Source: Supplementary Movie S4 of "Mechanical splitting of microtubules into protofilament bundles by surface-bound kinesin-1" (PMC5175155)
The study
The authors attach kinesin-1 motors to glass in a flow cell, let them propel purified, paclitaxel-stabilised microtubules in the presence of ATP, and examine how the filaments behave and wear during transport. There are no cells. They compare a short GFP-kinesin, held by anti-GFP antibodies, with full-length Drosophila kinesin at several surface densities.

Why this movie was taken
It is a close view of individual filaments in the gliding assay, taken to follow their shape and path. Only the microtubules are fluorescent here (TRITC-labelled tubulin, shown in grey); the motors are not visible. The motor construct is not stated for this movie but is probably GFP-kinesin. Single panel, 60 frames; the printed clock runs from 00:00 to 01:58, read as min:s, so about 2 s per frame. Scale bar 5 µm.

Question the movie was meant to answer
What paths and shapes do gliding microtubules take over time, and do these change?

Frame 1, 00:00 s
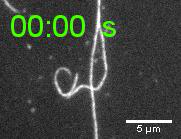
Surface-bound kinesin-1 drives this system. Each motor is anchored to the glass, hydrolyses ATP and steps toward a microtubule's plus end, so the filament itself slides with its minus end leading. Each microtubule is a hollow tube of laterally bonded tubulin protofilaments, and paclitaxel keeps it from disassembling. Intact microtubules are very stiff, with persistence lengths of millimetres in other work, so they should glide along nearly straight paths unless motors, obstacles or structural defects bend them. The movie asks whether sustained transport changes those paths and shapes.

One long filament, or filament segment, is already nearly straight, while a connected or overlapping one bends sharply, crosses it and curls into an open loop only 2–3 µm across. Such curvature implies substantial force, from motors pushing against a pinned or slowed region, or a lattice that is itself altered. The two strands merge into a brighter shaft at the upper junction, and the small loop also has a short branch with a free end. These forks could be separate microtubules lying together, or one tube split lengthwise into protofilament bundles; the extra brightness where strands merge fits both. The loop's fainter tip may contain fewer protofilaments, or may be moving during exposure. A single frame cannot settle this or show gliding direction.

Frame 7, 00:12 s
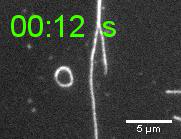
The short curled microtubule is now circling on itself, led by a front that is not a full tube. Its leading tip advances round the loop while its free tail follows in, leaving a closed ring about 2 µm across by 10–12 s. The filament is about 7 µm long, more than the circumference, so it overlaps itself. Before it closes, its leading 2.5–3 µm carries only about two thirds of the tubulin signal per length of the rest, with a fairly abrupt step between them. That fits a bundle of protofilaments missing part of the wall, probably with built-in curvature, which steers while the fuller rear follows its track.

The strand that seemed joined to the loop is a separate microtubule. Its trailing end withdraws along its curved path, past the crossing and toward the upper fork, at roughly 0.45 µm/s. That speed is plausible for kinesin-1, and paclitaxel makes shrinkage unlikely, so it is probably gliding away. This corrects the idea that the loop's short branch was a split: it was the curled filament's own tail. The upper fork stays in place as this end approaches, favouring two filaments converging over one split tube.

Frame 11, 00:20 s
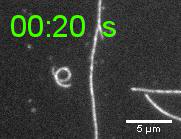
Kinesin drives the curled microtubule into an even tighter turn. Its leading tip slips inside its own ring at 14 s, sweeps round and crosses its own body by 20 s, emerging as a faint stub outside a loop now only about 1.6 µm across. The tail end, left outside as an arc, follows the same way round. Because one body can overlap itself without stalling, motors must still grip most of its length. The faint stub is the front end of the dim leading bundle, so its faintness probably reflects missing protofilaments rather than movement; the fuller rear now bends as tightly as the front that led it.

Two microtubules glide in near the loop at about 0.5 µm/s, one nearly straight and one smoothly arcing toward it, so the same assay produces both shapes. The withdrawing strand matches their speed, supporting gliding. The shared shaft thins, apparently from its far end, before that strand's tail reaches the fork; possibly the long filament is sliding the opposite way, ending the overlap from both sides.

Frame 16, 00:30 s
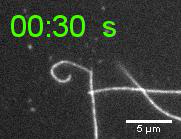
Kinesin drives the curled microtubule out of its own loop. The faint stub travels outside the ring and over the top, then heads almost straight toward the long filament at about 0.4 µm/s, while the tail follows round and the closed ring opens into a hook. Laid out, the filament is about 7.6 µm long. Its leading 2.5–3 µm carries only about 60% of the tubulin signal per length of its rear, which matches intact neighbours. This step keeps its place along the filament through coiling and uncoiling, so it is structural: probably a protofilament bundle projecting from a full tube. The bundle now runs nearly straight where it had been tightly bent, so its curvature is not rigid; motors holding it, and how it lies on the surface, may decide when it curls.

The shared shaft resolves into two separate microtubules sliding apart. One leaves upward as the long filament's trailing end retreats the other way at nearly 0.5 µm/s, so the fork was antiparallel overlap. The corner at 30 s is the curled filament's tip meeting that trailing end, not a kink.

The incoming filaments cross without stalling. The arcing one's leading end grows faint and blurred, probably lifted or swinging between motors.

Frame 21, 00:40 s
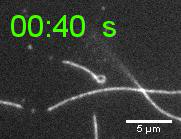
Kinesin now winds the microtubule's dim leading bundle into a much smaller ring. The tip travels on to about 34 s with no ring, then closes by 36 s into a loop under 1 µm across. The tail keeps advancing at about 0.45 µm/s, so some 3 µm of filament disappears into a ring that hardly grows and brightens by 40 s. That fits overlapping turns, not shrinkage. The length taken up is close to that of the dim front, while the full-brightness rear stays outside and gently curved. The curl therefore appears where protofilaments are probably missing, as expected if an open sheet bends more easily than a closed tube, or is curved by nature. No visible filament touches the site, although an invisible defective motor could have pinned the tip and started the coil.

The other filaments keep gliding at similar speed, one newly entering. The long one's trailing end clears the crossing, whose partner bends into a broad arc. The arcing filament's blurred front lengthens beyond its crossing, probably lifted there and poorly held by motors; peeling is not excluded.

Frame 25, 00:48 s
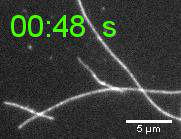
Kinesin breaks the wound front off the microtubule, as far as the lengths can tell. The ring opens at 42 s and shrinks to a bright knot at 44 s, with a faint stub on the other side of the body, while the full-brightness rear pushes straight on and meets the broadly arched neighbour at a shallow angle by 46 s. The body then shines about 1.4 times as strongly as an intact neighbour along its length, as if the dim front lay alongside it. By 48 s a thin, faint segment nearly 3 µm long projects behind the tail. Paclitaxel-stabilised filaments should not grow that fast, so it was already there, hidden. The rear body is over 4 µm long, so a front of that size still attached at its leading end could not reach past the tail; it probably tore free between 42 and 46 s and slid back along its parent.

The other gliding filament's blurred front comes down: its tip is sharp at 42 s while the stretch behind stays faint, and all is sharp by 46 s. It was lifted, not peeled. Two other microtubules meet and cross without stalling.

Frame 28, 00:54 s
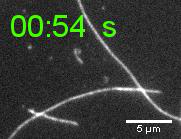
Kinesin carries the microtubule's loosened front and its rear body apart, the best evidence so far that motors are splitting the lattice. By 50 s a gap separates them, and they glide oppositely at roughly 0.3–0.4 and 0.5 µm/s. The thin piece, about 2.7 µm long, carries about 60% of its neighbours' tubulin signal per length. Length and signal both match the dim leading stretch seen before the break, so it is almost certainly that front, turned round, and a hidden, separate microtubule is unlikely. Its own leading end curls into a loop under 1 µm across by 54 s. Low signal with such curling suggests a protofilament bundle. In other work, bundles split from gliding microtubules circle and move more slowly than intact filaments (PMC5522458).

A faint tuft at the brighter piece's tail also stays behind, detached by 54 s, perhaps a smaller curled bundle. The brighter piece now slides along the broadly arched microtubule in the opposite direction. The neighbours keep smooth paths, so severe curling remains confined to the damaged filament's parts.

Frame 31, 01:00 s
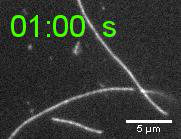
Kinesin winds the thin fragment completely into its own loop, then pushes part of it out again. The tail shortens as the loop brightens to a compact knot by 58 s, and at 60 s a stub about 1 µm long emerges from the knot's far side. The parent filament's front did the same, so the tendency to coil and uncoil survives the break, as expected if this piece is a flexible protofilament bundle. The detached tuft is also under way: it travels more than half of a circle about 1 µm across in these 6 s, so motors drive even this smaller, fainter piece.

The brighter piece and the arched microtubule slide apart antiparallel at about 0.5 µm/s, their overlap gone by 60 s. The piece's front fans into a blur at 56 s and trails faintly beyond the long filament it crosses by 60 s. It may be lifted over the crossing, as another was, but fraying is also possible in a damaged filament.

The lower microtubule clears its crossing at unchanged length and sheds nothing visible; the faint specks behind it were on the surface before it arrived. The long crossing filament's trailing end glides into view.

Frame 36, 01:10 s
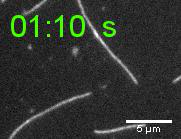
Kinesin breaks the coiled fragment again, so wear continues in the pieces already shed. By 62 s the stub has left an open ring under 1 µm across. It glides on at about 0.4 µm/s, reaches the long filament at 66 s, then shows as a bright patch travelling along it toward its trailing end. The long filament slides the opposite way, so the stub is not being carried; surface motors probably drive both side by side. The remaining ring tightens into a knot that stays put.

The detached tuft keeps to its circle, about 1 µm wide, taking about 10 s a lap. Such steady turning suggests a bent protofilament bundle; bundles of this kind also circle on kinesin surfaces in other work (PMC5522458).

The brighter piece is nearly lost in blur at 64 s, then sharp by 66 s, gliding away with the tubulin signal of an intact filament. That favours lifting over fraying. Intact neighbours keep sliding at 0.45–0.5 µm/s, the lower one gently curving behind its turning tip.

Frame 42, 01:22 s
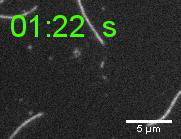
Kinesin keeps driving even sub-micron fragments, and their paths now differ from those of the long filaments. The detached tuft completes another lap of the same circle, about 1 µm across, in roughly 8 s (about 0.4 µm/s). Repeating one turn in one direction suggests a stable bend in the piece, probably an open sheet of protofilaments with built-in curvature, rather than chance steering. A pivot on a dead motor seems less likely, since the whole piece travels.

The bright patch leaves the long filament's side at 74 s and becomes a separate rod about 0.7 µm long, gliding on at about 0.25–0.3 µm/s against the long filament. Surface motors were therefore driving both side by side. The knot stays put, flickering between compact spot and tiny ring, so it may be turning in place.

The long microtubules hold 0.45–0.5 µm/s. The lower one swings its front through a broad turn and its body follows without breaking, so gentle steering alone does not cause the tight curling.

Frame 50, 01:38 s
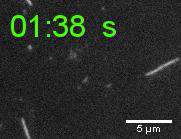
Kinesin now carries the rod fragment from a broad arc into a tight turn, and the rod loses a piece there. It travels at roughly 0.35 µm/s until 90 s, steering progressively to one side, then doubles back. At 94 s, as it turns, its signal has dropped by about a third and a faint speck sits just behind it where none was before. The speck stays put while the shortened rod goes on into a loop under 1 µm across by 98 s. The tuft meanwhile repeats its circle about 1 µm across in roughly 10 s, turning the opposite way. Opposite turning in such close neighbours argues against flow or a shared motor bias. It fits curvature built into each piece, probably a protofilament sheet bound by one face or the other, though fragments this short hold few motors and are easily steered by chance.

The knot opens into a faint ring about 1 µm wide at 84 s, then spreads and fades without moving away. The tuft and intact microtubules keep their brightness, so bleaching does not explain it; the coil is loosening, and may be losing tubulin or lifting off.

The long microtubules leave at 0.45–0.5 µm/s, and newcomers enter smoothly. Tight circling remains limited to the damaged filament's remnants.

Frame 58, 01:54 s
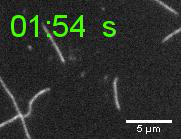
Kinesin now bends microtubules that showed no earlier damage, so my claim that tight bending stays confined to the remnants was too strong. The straight 4 µm filament glides at about 0.45–0.5 µm/s until its tip reaches the circling tuft at 1:46–1:48. The tip then swerves roughly 90° within about 1 µm, and the body follows through the same bend and emerges almost straight, with little change in length. Its lattice evidently bends and recovers. The tuft probably deflected the tip or blocked nearby motors, although chance steering is possible; it survives and keeps moving in a small loop.

Elsewhere, a microtubule crosses another, straight at first, then bows into an S just beyond the crossing as its front slows to about 0.35 µm/s. Probably motors behind push faster than the front advances, buckling a stretch lifted off its motors. Another filament passes near the faint knot undeflected, so fragments do not bend every passer-by. The knot itself keeps fading, to less than half its strength at 1:38, while the tuft and the intact filaments hold theirs; the coil is probably coming apart or leaving the surface. No new break is visible.

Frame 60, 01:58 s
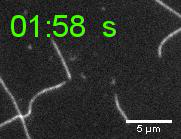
Kinesin is now driving the S-shaped microtubule through a bend that stays in place. Its tip recovers to about 0.45–0.5 µm/s, so more filament threads through the sharp turn beside the crossing while that turn hardly moves. This corrects my last note: a continuing buckle should keep growing, whereas here motors beyond the turn probably hold the body on the curved track. The filament does not visibly break.

Another microtubule, newly arrived, swerves by over 45° within about 2 µm, with no visible obstacle, and its body follows. Tip steering alone may therefore bend an apparently intact filament, although an invisible obstacle is possible. The filament deflected earlier curves again, while one beside the faint knot stays nearly straight at constant length.

The small fragments are still moving and reorienting locally. Over the movie, one filament with a dim, curling front coiled, lost that front and left circling remnants. The front carried only about 60% of a full filament's tubulin signal before it broke off, so it was probably already a protofilament bundle; fluorescence cannot show the lattice itself or how the bundle formed.

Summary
Surface-bound kinesin-1 uses ATP to step along microtubules, so each filament slides minus end first, its body following the path its tip finds between motors. Long microtubules glided at about 0.45–0.5 µm/s and mostly crossed one another without stalling. One shorter microtubule, about 7.6 µm long, behaved differently. Its leading 2.5–3 µm carried only about 60% of the tubulin signal per length of its rear, as expected of a protofilament bundle, and led the filament round in circles. The filament closed into a ring about 2 µm across by 10–12 s, tightened by 20 s and uncurled by 30 s; its front then wound into a ring under 1 µm at 36–40 s. Between about 42 and 50 s that front tore off and glided away backwards, with the same length and dimness, and a faint tuft was left by 54 s. The front piece coiled, then broke again near 62 s into a short rod and a stationary knot. The tuft circled throughout; the rod shed a speck near 94 s and was circling by 98 s; the knot faded in place. From about 01:46, apparently intact newcomers also bent sharply without visibly breaking.

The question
Gliding microtubules took straight paths, broad arcs, S-bends and tight loops, and these changed over time. The curled filament went from open loop (00:00) to hook (00:30), then to separate fragments (00:54) whose remnants circled or stayed nearly in place (01:22). Its rear followed wherever its dim, curling front led, and once rid of that front it glided on without coiling while in view. Whole-looking filaments can also change course: at 01:58 one carries an S-bend beside a crossing and another curves sharply with no visible obstacle. The movie answers clearly that paths and shapes change, and largely why for this filament. Its front was already dim when filming began, so the movie does not show how the bundle formed, nor how common this is.

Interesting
The tuft and rod turned in opposite directions within a few micrometres. Each may be a protofilament sheet with built-in curvature, bound by one face or the other. In other work, bundles circle on kinesin while single protofilaments glide straight (PMC5522458). I am sure of the turning and unsure of the cause. Many fragments could be tracked for persistent handedness, with electron microscopy counting their protofilaments.

The dim front coiled, straightened and recoiled before it broke off. Its curvature may be set by how motors hold it, with an open edge or the step to the full tube as the weak point. The dimness and shape changes are clear; the weak point is a guess. Following filaments from before their fronts dim, with calibrated intensity at several motor densities, would test it.

A straight microtubule swerved about 90° where it met the circling tuft (01:46–01:48). Shed pieces may act as obstacles that bend intact filaments and so spread wear. My confidence is low: this is one event, another filament passed the knot undeflected, and one curved with no obstacle visible. Adding prepared fragments and comparing bending and breakage rates would test it.

